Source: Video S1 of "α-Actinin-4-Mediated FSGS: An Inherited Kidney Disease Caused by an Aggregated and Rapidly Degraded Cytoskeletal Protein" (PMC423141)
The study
The authors ask how point mutations in the gene for α-actinin-4, a protein that cross-links and bundles actin filaments, affect the protein and the kidney. The mutations are linked to focal segmental glomerulosclerosis, a human kidney disease. They use biochemistry, cultured cells and mice.

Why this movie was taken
It shows the wild-type protein; companion movies show the K228E and T232I mutants. Differentiated cells of a conditionally immortalized mouse podocyte line were injected in the nucleus with plasmid encoding wild-type GFP-α-actinin-4, kept at 37°C and filmed by fluorescence microscopy with a cooled CCD camera some hours later (2-4 h in the figure legend, 4-6 h in the text). Single greyscale panel, 45 frames; bright signal is taken to be the GFP fusion. The paper mentions images collected at 1 min intervals for its colour overlays, but does not state the frame interval of this movie. No clock or scale bar is visible in the frames supplied.

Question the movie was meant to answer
Where is wild-type GFP-α-actinin-4 in the cell, and how does its distribution behave over time?

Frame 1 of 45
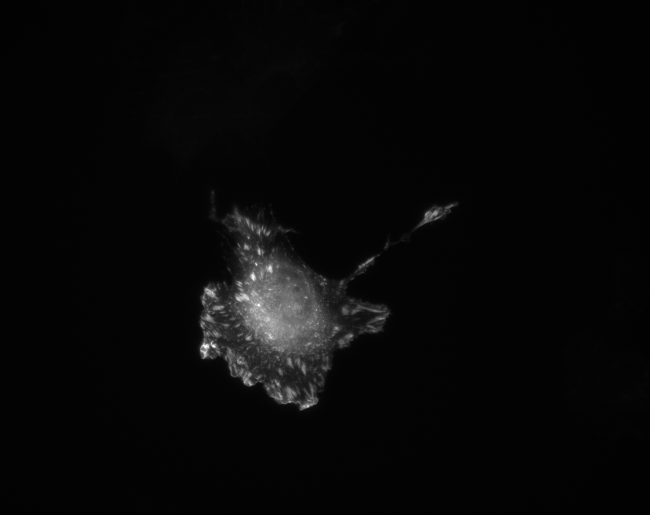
This podocyte has sorted wild-type GFP-α-actinin-4 into the places where its actin network meets the substrate and the membrane. In the kidney, podocytes wrap glomerular capillaries with actin-rich foot processes that help form the filter. α-Actinin-4 works there as an antiparallel dimer with an actin-binding domain at each end, so it can cross-link filaments, and in other cells it also links them to integrin adhesions. Known work shows these bonds are short-lived, which lets a network bear load yet rearrange. The movie tests whether the normal protein stays mobile with the cytoskeleton, as a reference for the mutants.

Here the protein fills elongated, mostly radially oriented patches under the spread margin and the short lobe beside the cell body, probably focal adhesions and the ends of actin bundles anchored there. It also lines the scalloped, folded outer edge, probably ruffling lamellipodia, and marks a long thin process with a swollen tip. Fine puncta and a diffuse haze cover the cell body, suggesting a soluble pool, although the cell's thickness adds to that haze in widefield. No large aggregates stand out. One frame cannot show which edges are advancing or how fast the protein exchanges.

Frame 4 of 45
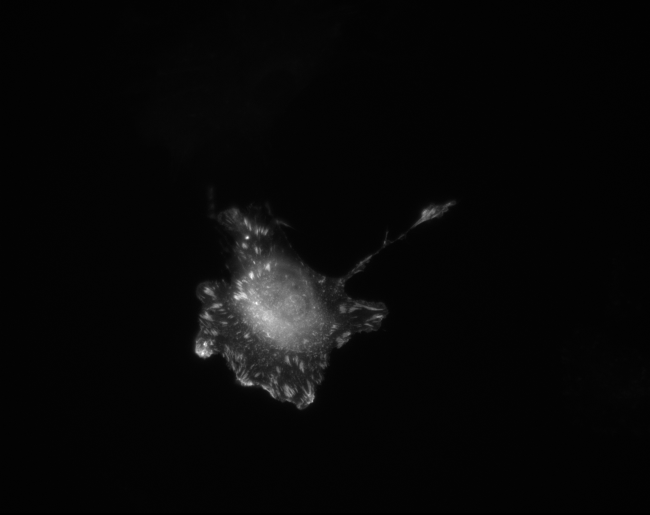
The podocyte is remodelling its edge while most of its anchorage holds. α-Actinin-4 patches under the lower margin, beside the nucleus and in the short side lobe can mostly be followed in the same arrangement, as expected if adhesion-anchored bundles outlast the actin turning over at the edge. The whole cell shifts slightly together, so I discount that part.

Beyond that shift, the two side lobes swell outward modestly. The upper one spreads a dim, rounded rim past its patches, while the lower one fills into a bright, rounded mass. The lower margin's folded ruffles smooth into a thin α-actinin-4 line, supporting the ruffling suggested earlier. Probably, branched actin is assembling at the lobes as folds elsewhere collapse, with α-actinin-4 binding the new filaments and leaving dismantled ones.

One compact spot at the cell's upper end, among the patches there, brightens and persists, perhaps a small actin focus. The perinuclear haze looks stronger and its puncta softer, but a focus change could explain that. The long process keeps its reach.

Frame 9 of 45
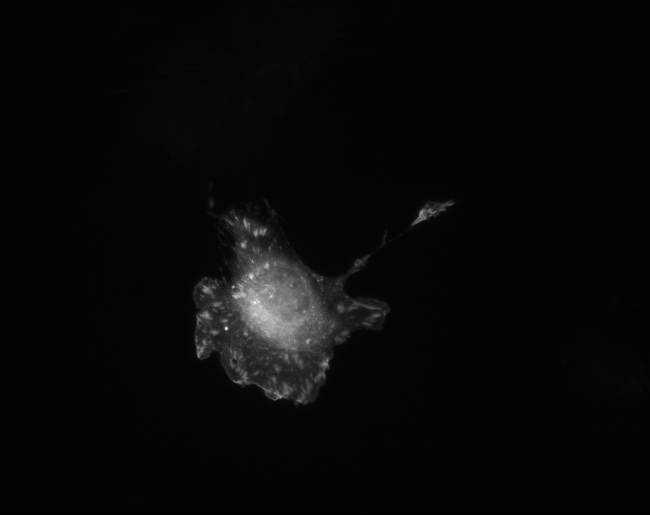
The podocyte keeps switching between pushing its edge out and folding it back, while its α-actinin-4 patches change more slowly. The lower side lobe's bright mass disperses, leaving a thin α-actinin-4 edge as the margin between the two side lobes fills in. Along the lower flank, a smooth rim advances, then folds into a bright ruffle. The upper end loses its dim rounded rim, leaving spiky strands, probably retraction fibres, beyond patches that remain.

The compact spot at the upper end did not persist: it fades within a few frames. Another appears inside the side margin, peaks and is already dimming. Such short lives argue against stable aggregates; these are probably brief actin assemblies that recruit and release α-actinin-4. Behind an earlier ruffle, a small round dark void appears and lasts, perhaps a macropinosome, though a local gap in the lamella is possible.

Lower-margin patches look finer and less distinct, suggesting adhesion turnover, though focus could contribute. The long process holds its reach while its tip refolds.

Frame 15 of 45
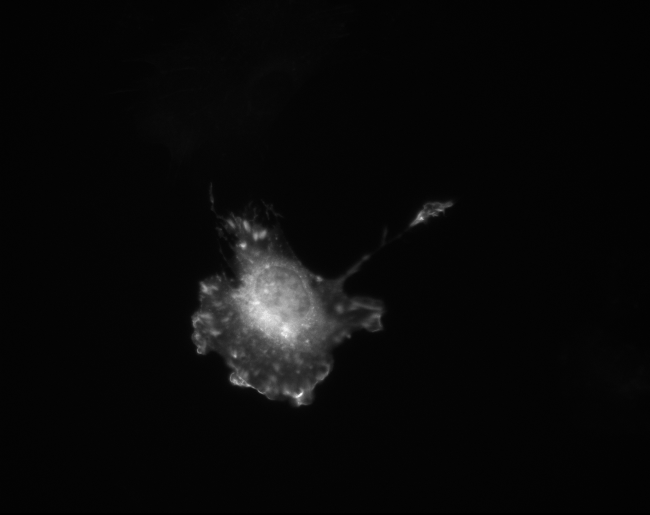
The podocyte is running local cycles of protrusion and folding, and α-actinin-4 follows each one. At the lowest margin a small lobe pushes out, its rim brightens into an arc, and that arc then lies inside the edge with dimmer lamella beyond it. This fits a ruffle moving inward, or new membrane extending past it. The short side lobe fills in and rounds before its end folds into a bright loop, while the lower flank's thin rim also folds.

Compact spots beside the nucleus and just inside the margin below the side lobes rise and fade within a few frames, strengthening the case for transient assemblies over stable aggregates. The second forms beside the earlier dark void, so it could be actin around an internalised vesicle, but that is a guess.

The large patches beside the nucleus fade into the haze, while those at the upper end stay compact through the same softening and only begin to creep inward. That difference suggests some adhesions near the nucleus are being dismantled. A rising focal plane probably still explains much of the softening at the lower margin and the sharper nuclear outline. The brighter haze in the last frame is mostly a brightening of the whole image.

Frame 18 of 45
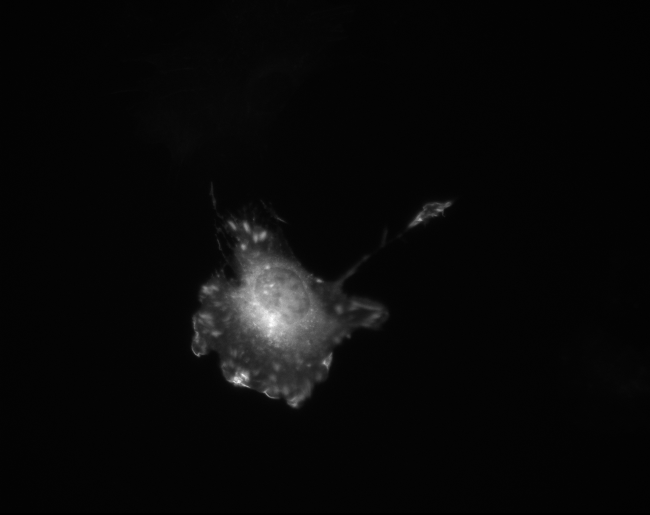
The podocyte completes a protrude-and-fold cycle within a few frames, with α-actinin-4 concentrating again at the fold. Between the two side lobes, the ruffled margin first opens into a smooth, dim lamella, then its lower corner refolds with a thin, bright α-actinin-4 rim. At the nearby lower corner, a ruffle compacts into a bright cluster while dim lamella advances beyond it. This favours new membrane extending past an existing ruffle, although the cluster also shifts slightly inward. Probably, branched actin drives the dim sheet, and α-actinin-4 builds up where the sheet folds and thickens.

The short side lobe does the reverse, unfolding its bright loop into a dim, rounded end that reaches farther out. The lowest arc fades as the lower flank folds into a bright wedge.

One perinuclear spot peaks and disappears while others brighten over the nucleus; widefield cannot tell whether those lie inside or above it. The upper patches stay distinct through these cycles but creep slightly toward the nucleus, while the long process keeps its reach. Anchorage therefore changes more slowly than the edge, without being quite fixed.

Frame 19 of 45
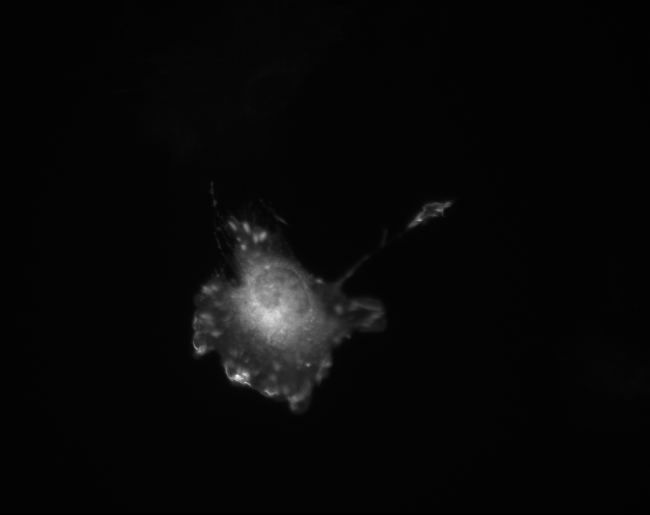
The podocyte dismantles some folds while building others within a single frame interval, so α-actinin-4 concentrated at a ruffle can leave as fast as it arrives. The lower flank's bright wedge disperses into a dim, soft streak, probably as the fold flattens and its crowded filaments come apart, though thinning alone would also dim it in widefield. At the lowest tip, a dim rounded lamella now extends past the brighter fold, again favouring new membrane pushing beyond an older ruffle.

The lower corner does the opposite: its dim outer sheet draws in and gains a sharp α-actinin-4 rim, while the cluster behind it persists. The loop at the side margin's lower end also compacts.

A compact spot inside the lower flank brightens almost in place, and the spots over the nucleus fade, consistent with brief local assemblies, although focus could affect the latter. The upper patches and long process hold, so the fast turnover remains at the free edge.

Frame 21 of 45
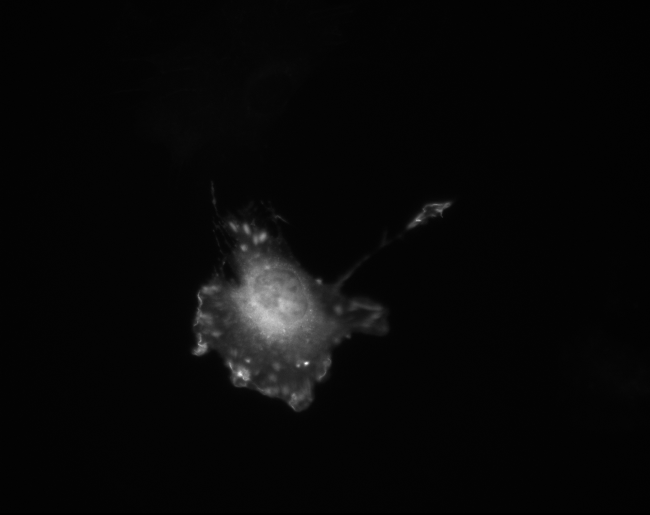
The podocyte now folds back much of the edge it had just pushed out, and α-actinin-4 gathers along the new folds. The side margin sharpens first near its lower end. Its upper part then draws in from a dim, rounded sheet to a wavy α-actinin-4 line just outside the patches. This is probably a lamella that lost its grip and buckled, crowding its actin, although fresh recruitment could add to the signal. At the lower corner, a dim sheet bulges past the bright cluster and then gains its own thin rim, while the lowest tip and lower flank also acquire edged rims. The flank's earlier streak therefore gave way to a new fold.

The compact spot inside the lower flank brightens sharply, mostly in the last step, and a fainter companion appears beside it. Both are probably small, growing actin assemblies, perhaps on vesicles. The upper patches remain distinct but keep creeping toward the nucleus, and the long process keeps its reach, so anchorage still changes more slowly than the edge.

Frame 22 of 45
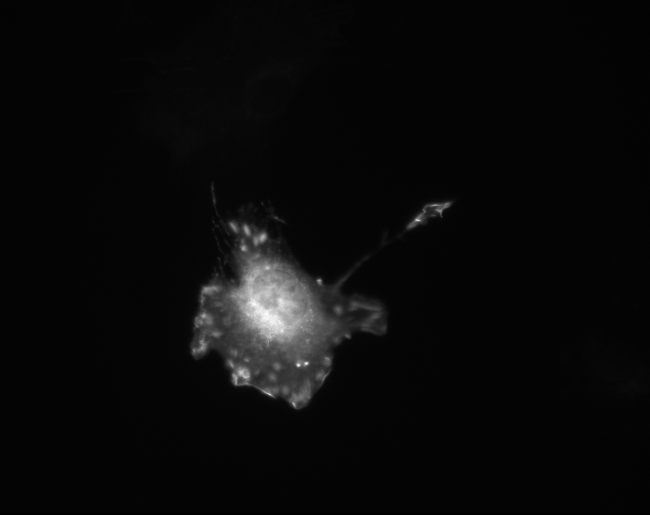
The podocyte swaps folds again within one frame interval. The wavy α-actinin-4 line along the upper side margin breaks up into soft patches and a small ring while the edge stays roughly in place. The buckled sheet has probably flattened or tilted, releasing crowded actin, so that fold was brief. At this margin's lower end, dimmer lamella spreads just past the compact fold. The lower flank's curled rim opens into a straighter line farther out.

The margin between the lower corner and the lowest tip instead becomes a thin, bright, slightly concave line, and the tip's lobe narrows to a bright point. This is probably actin aligned under tension between two anchored corners, though an upturned edge would look similar.

The companion spot inside the lower flank brightens to match its neighbour, which holds its place but has begun to dim relative to the rest of the cell, so the pair matures one after the other. The stronger perinuclear haze is no recruitment, because the whole image is brighter in this frame. The upper patches stay distinct and the long process keeps its reach.

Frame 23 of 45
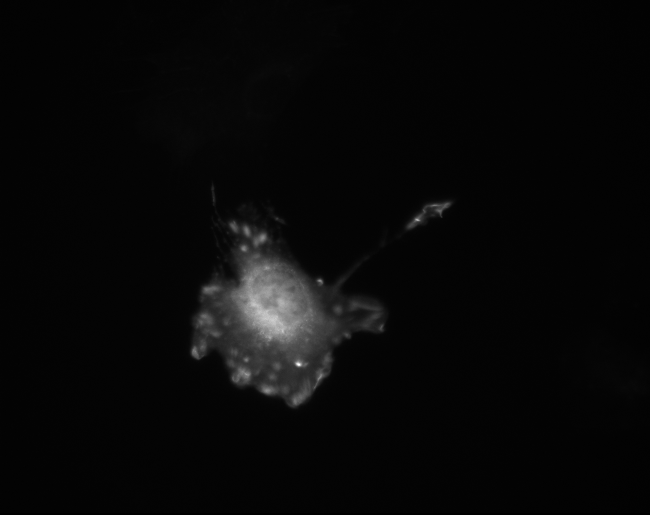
The podocyte releases the thin α-actinin-4 line along its lowest margin within one frame interval, and the edge there bulges into soft, rounded lobes. I had favoured actin under tension, but so brief a line that gives way to a convex edge fits an upturned fold better, although a slackening cable could also let the membrane push out. The lowest tip blunts too, while the lower corner draws its point back into a rounded cluster. The lower flank builds instead, thickening its edge line into a bright fold with dim lamella just outside it, and the side margin's lower end compacts.

Inside the lower flank, the older spot fades to a faint tail while its companion becomes the brighter of the two. Actin assembly has therefore passed from the first site to the second. They could be two separately timed assemblies, or one whose centre shifts.

The perinuclear haze and several edges soften together, so focus probably contributes there, and the image as a whole returns to its usual brightness. The upper patches remain distinct, and the long process keeps its reach.

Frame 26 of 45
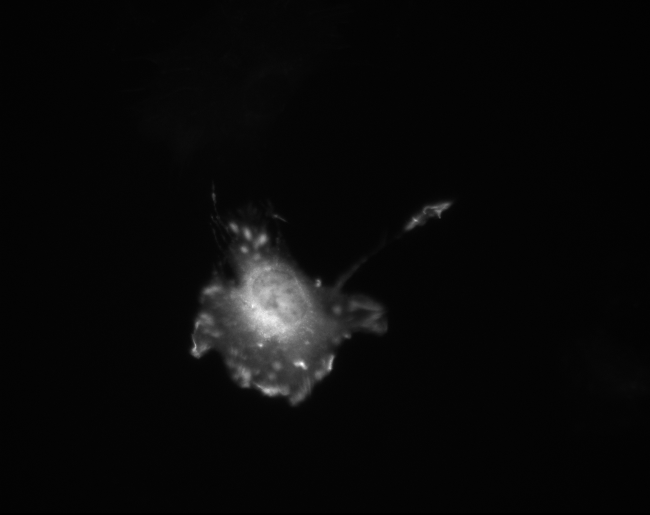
The podocyte rebuilds folds along three stretches of its free edge, and α-actinin-4 concentrates at each. Along the lowest margin, the soft lobes give way within one frame to a thin line, which then thickens into a bright, uneven band. This recurrence and broadening further favour an upturned lamella crowding its actin over a taut cable. At the side margin's lower end, a rim forms underneath and later extends up the outer edge. The lower flank first loses its fold, then builds a short, straight one nearer the side lobe, so α-actinin-4 probably exchanges between sites rather than staying in one structure.

The bright spot inside the flank elongates and bends back toward the place of the one that faded, as its own peak dims. The two may therefore belong to one spreading assembly. Beside the nucleus, another spot flares and vanishes within about a frame, which argues against a stable aggregate there.

At the upper end, two neighbouring patches fuse as one shrinks to a tail on the other, and another slides toward the nucleus. Probably, bundles under tension are drawing these adhesions inward. The long process keeps its reach.

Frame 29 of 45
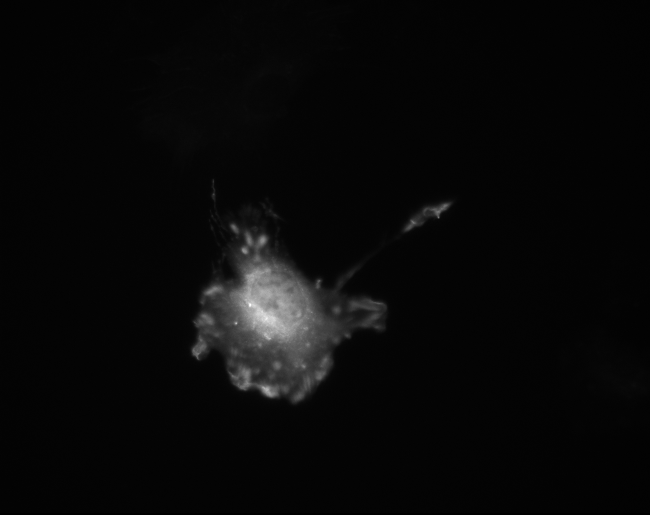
The podocyte dismantles the actin assembly inside its lower flank, and wild-type α-actinin-4 leaves with it. The bent bright spot splits into small, dim foci within one frame, and these then fade almost into the background. That supports one linked assembly breaking up and argues strongly against a stable aggregate there. The flank's straight fold also comes apart over the interval: it turns clumpy as dim lamella appears outside it, then softens, probably as the sheet flattens and its crowded filaments disperse.

Folding continues elsewhere. The side margin's long rim retreats to a compact loop at its lower end, while the lower corner gains a thin rim. The short side lobe builds a fine α-actinin-4 line along its upper edge, which then continues around the tip.

A spot beside the nucleus persists throughout, so these foci differ in lifetime; a new one appears nearer the side margin only at the end.

Anchorage at the upper end is now moving. One elongated patch slides toward the nucleus by about an eighth of the nucleus's width in three frames, faster than before, while its outer neighbour barely moves. Probably, the bundle attached to it is shortening as its grip weakens. The long process keeps its reach.

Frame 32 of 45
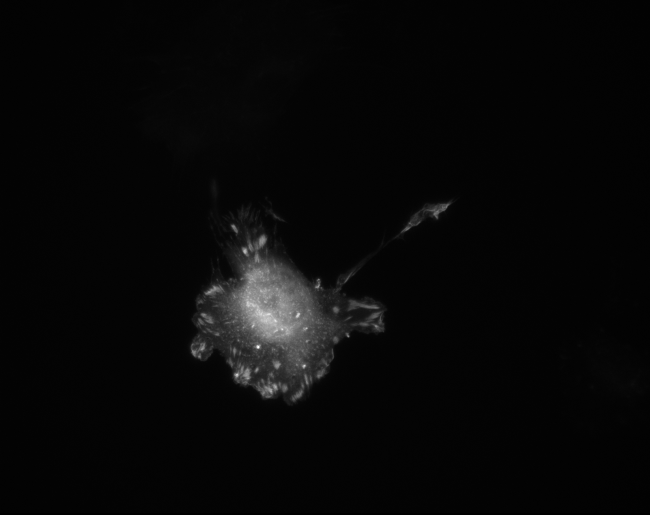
The podocyte still has α-actinin-4 anchorage beneath its moving edge, but part of it has been remodelled. Most of the abrupt sharpening comes from a refocus onto the cell's underside, not new assembly. Elongated, mostly radial patches are resolved again under the lower and side margins and in the short lobe, the pattern expected of focal adhesions and anchored bundle ends, so much of their earlier softening was focus. Not all was: the large patches beside the nucleus and an inner row under the lower margin, both clear in early frames, do not return. Those adhesions were probably dismantled. At the upper end, the sliding patch can be followed through the blur and keeps moving inward among its neighbours.

The plane also sorts structures by height. The outermost upper fibre blurs, so it is probably lifted off the substrate, while the persistent perinuclear spot drops out and probably lies higher in the cell. Abundant ventral puncta may be small actin or endocytic sites.

Once focus is steady, one spot below the nucleus brightens strongly within a frame, another appears at the lower flank's corner and one by the lowest margin dims, so brief recruitment continues. The side margin's compact loop has opened into a rounded lobe, probably a fold relaxing.

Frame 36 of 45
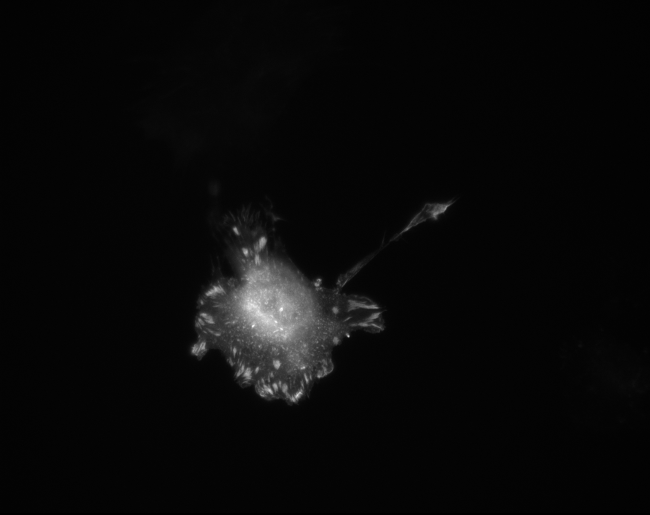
The podocyte recycles α-actinin-4 through brief actin assemblies while most of its adhesion-like patches stay put. With focus steadier, most ventral patches at the side and lower margins can be followed individually, which supports persistent anchorage there much better than the blurred stretch could. At the upper end the sliding patch is lost among its inner neighbours, probably by merging with them, while the others hold their places.

The bright spot below the nucleus stretches, curves and breaks up within about three frames. The one inside the lower flank dims, flares at nearly the same site, then lengthens and fades, suggesting repeated assembly there. Another over the cell body disappears and a small dark void becomes visible at about its position. That fits actin around an internalised vesicle, though no uptake is seen. A further spot brightens over the nucleus by the end.

The rounded lobe at the side margin's lower end draws back onto a cluster of elongated patches, probably as unanchored lamella collapses to its adhesions. The lowest tip pushes out a dim lobe and refolds it. The lower flank instead bulges outward and gains a folded rim, while the long process's tip smooths into a broader sheet without losing reach.

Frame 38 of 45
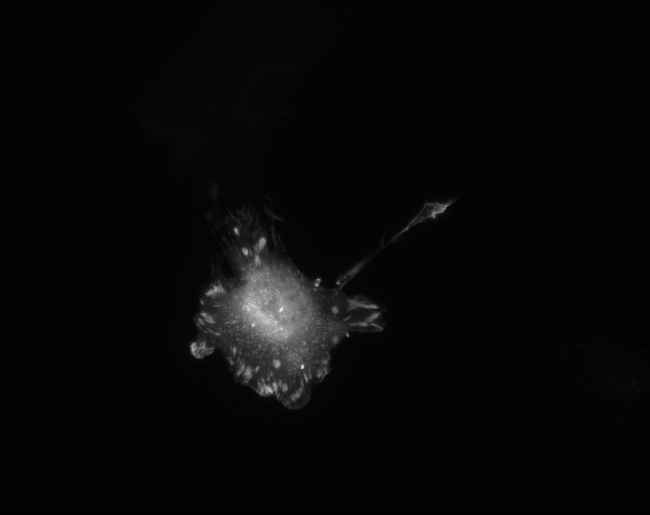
The podocyte reverses edge activity at three sites while its adhesion-like patches stay put, so lamella again turns over around standing anchorage. At the lowest tip, the bright fold gives way to a dim rounded lobe that spreads farther over two frames. Elongated α-actinin-4 patches remain behind its rim, so new branched actin is probably pushing membrane beyond older adhesions as crowded filaments disperse. At the side margin's lower end, the edge that had drawn back onto its patches first spreads as a dim sheet, then crumples into a bright, folded outer rim. The lower flank does the opposite: its bulge collapses into a clump, then draws in further and dims.

The compact spot inside the lower flank flares again at almost the same site, and is brightest at the end. This strengthens the case for repeated local actin assembly there, although the trigger is unknown. The spot just below the short side lobe fades, while the one over the nucleus persists. The long process keeps its reach.

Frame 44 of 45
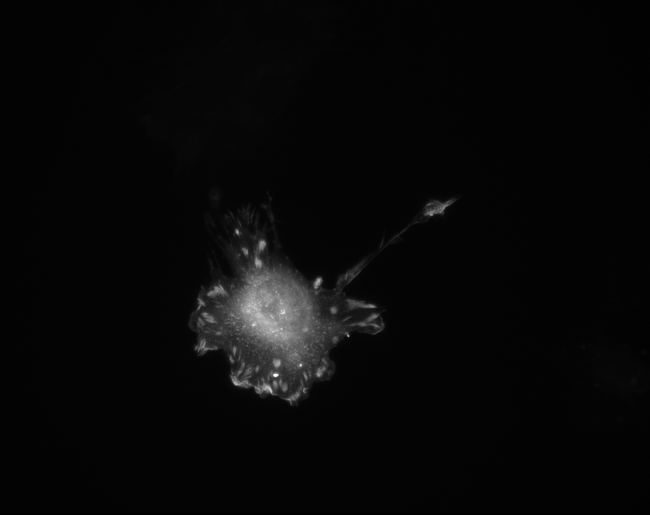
The podocyte hands α-actinin-4 from one brief actin assembly to another while most of its adhesion-like patches stay put. The compact spot inside the lower flank stretches and dims to a thin streak, then regains a small, sharp point at the end. A new one appears near the lowest margin, grows over about three frames, then begins to shrink. They overlap in time, so a shared soluble pool is likelier than one moving aggregate. The spot over the nucleus nearly vanishes, flares at about the same site and ends as a tiny hook. It is therefore not simply persistent, as I wrote, and may be repeated assembly, perhaps around a vesicle.

At the edge, the lowest tip's dim lobe folds and draws in to a point, probably as unanchored lamella retracts. The lower corner pushes a dim sheet well past its patches, then crumples it into a bright ridge. The crumpled rim at the side margin's lower end collapses onto its elongated patches. The lower flank and upper side margin instead end with dim sheets beyond their patches. The upper end's few patches creep slightly inward again. The long process keeps its reach as its tip gathers into a compact, meshed knot.

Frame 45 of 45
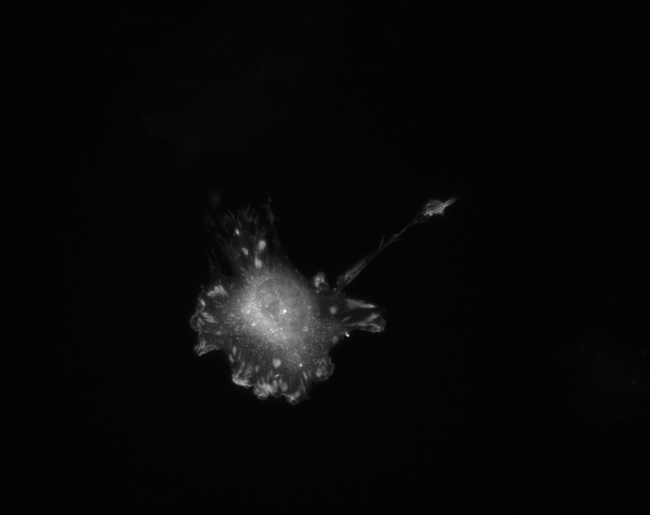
The podocyte breaks down its newest actin assembly within one frame interval, and wild-type α-actinin-4 leaves with it. The bright spot near the lowest margin, only beginning to shrink before, is now a faint streak. The patches around it keep their brightness and place, so the loss is local and neither bleaching nor focus is a likely cause. Over the nucleus, the tiny hook compacts into a brighter spot with a faint tail, so assembly there probably continues.

At the lower flank, the bright cluster disperses as the dim sheet gains a thin, folded rim. The side margin's sheet and the short side lobe's rounded end also fold, probably as unanchored lamella buckles. The small protrusion beside the long process loosens and gains a dim, rounded neighbour.

Across the movie, the protein marks slowly changing anchorage, cycling edges and short-lived foci, without a lasting large aggregate. The anchorage itself was remodelled, as upper-end patches slid inward and merged and others near the nucleus were lost. That fits mobile, reversible cross-linking, although exchange within the steady patches was never measured.

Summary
The podocyte keeps α-actinin-4 in three actin systems that turn over at different rates. Elongated, probably adhesion-linked patches change slowest. Under the side and lower margins they blur mid-movie, return with refocus by frame 31, and mostly hold through frame 45. Elsewhere they are remodelled. The large patches beside the nucleus and an inner row under the lower margin, clear in frames 1-9, never return. At the upper end one patch slides toward the nucleus by about two-fifths of its width between frames 9 and 32, and others fuse.

The free edge pushes out, folds and flattens within one to a few frames, for example in frames 18-23 and 36-45. α-Actinin-4 brightens in folds and disperses as they open, probably through crowding and binding of new filaments. Compact spots form a third, brief population. In the lower flank one spot peaks at frame 21 and fades as its neighbour takes over in frames 22-25, and both are gone by frame 29. A spot near the lowest margin appears at frame 40 and collapses between frames 44 and 45.

The long process keeps its reach while its tip refolds into a compact knot by frame 45. The frame interval is not stated, so none of this converts to minutes.

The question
The movie answers where the protein is clearly, and how it behaves partly. Wild-type GFP-α-actinin-4 occupies adhesion-like patches, ruffling edges, the process, transient spots and a diffuse, probably soluble pool (frames 1, 32 and 45 are among the sharpest). Its distribution is dynamic: edge signal rearranges within single steps (18-19, 22-23), spots come and go (23-29, 44-45), and no large aggregate persists.

In the companion K228E and T232I movies the bright clumps and bundles keep their shape. Over ten frames in steady focus, the fine pattern's correlation is 0.65 here, against 0.90 and 0.87 there. That supports greater mobility of the normal protein, but each is one cell and frame intervals may differ.

Signal movement does not measure molecular exchange, particularly in steady patches. Mid-movie defocus limits patch tracking, image brightness is rescaled in several frames (notably 15-18, 22 and 26-28), widefield confuses thickness with recruitment, and this is one cell expressing extra protein.

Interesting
1. Spots flare repeatedly at nearly the same site in the lower flank (frames 19-29, then 32-41). This could mean a local actin nucleation site or actin on internalised vesicles. I am confident of the recurrence, but not of the cause. Confocal imaging with an actin probe, fluid-phase dextran and endocytic markers, plus Arp2/3 inhibition, would test it.

2. Upper-end patches slide inward and merge, fastest around frames 26-32, while lower-margin patches stay in place. Bundles may be pulling on adhesions that are losing their grip as this end retracts; in fibroblasts, mutant integrins thought to grip ligand poorly give adhesions that slide inward with the actin (PMC8007706). I am confident of the sliding, less so of the cause. TIRF of paxillin with GFP-α-actinin-4, with and without myosin inhibition, would test it.

3. A small protrusion grows beside the base of the long process: a compact spot by frame 12, a loop at frame 33, a small lobe by frame 45, with signal that rises and falls on the way. It could be an early branch or just a ruffle. Its fate is unknown. Longer imaging with membrane and microtubule markers would distinguish these.

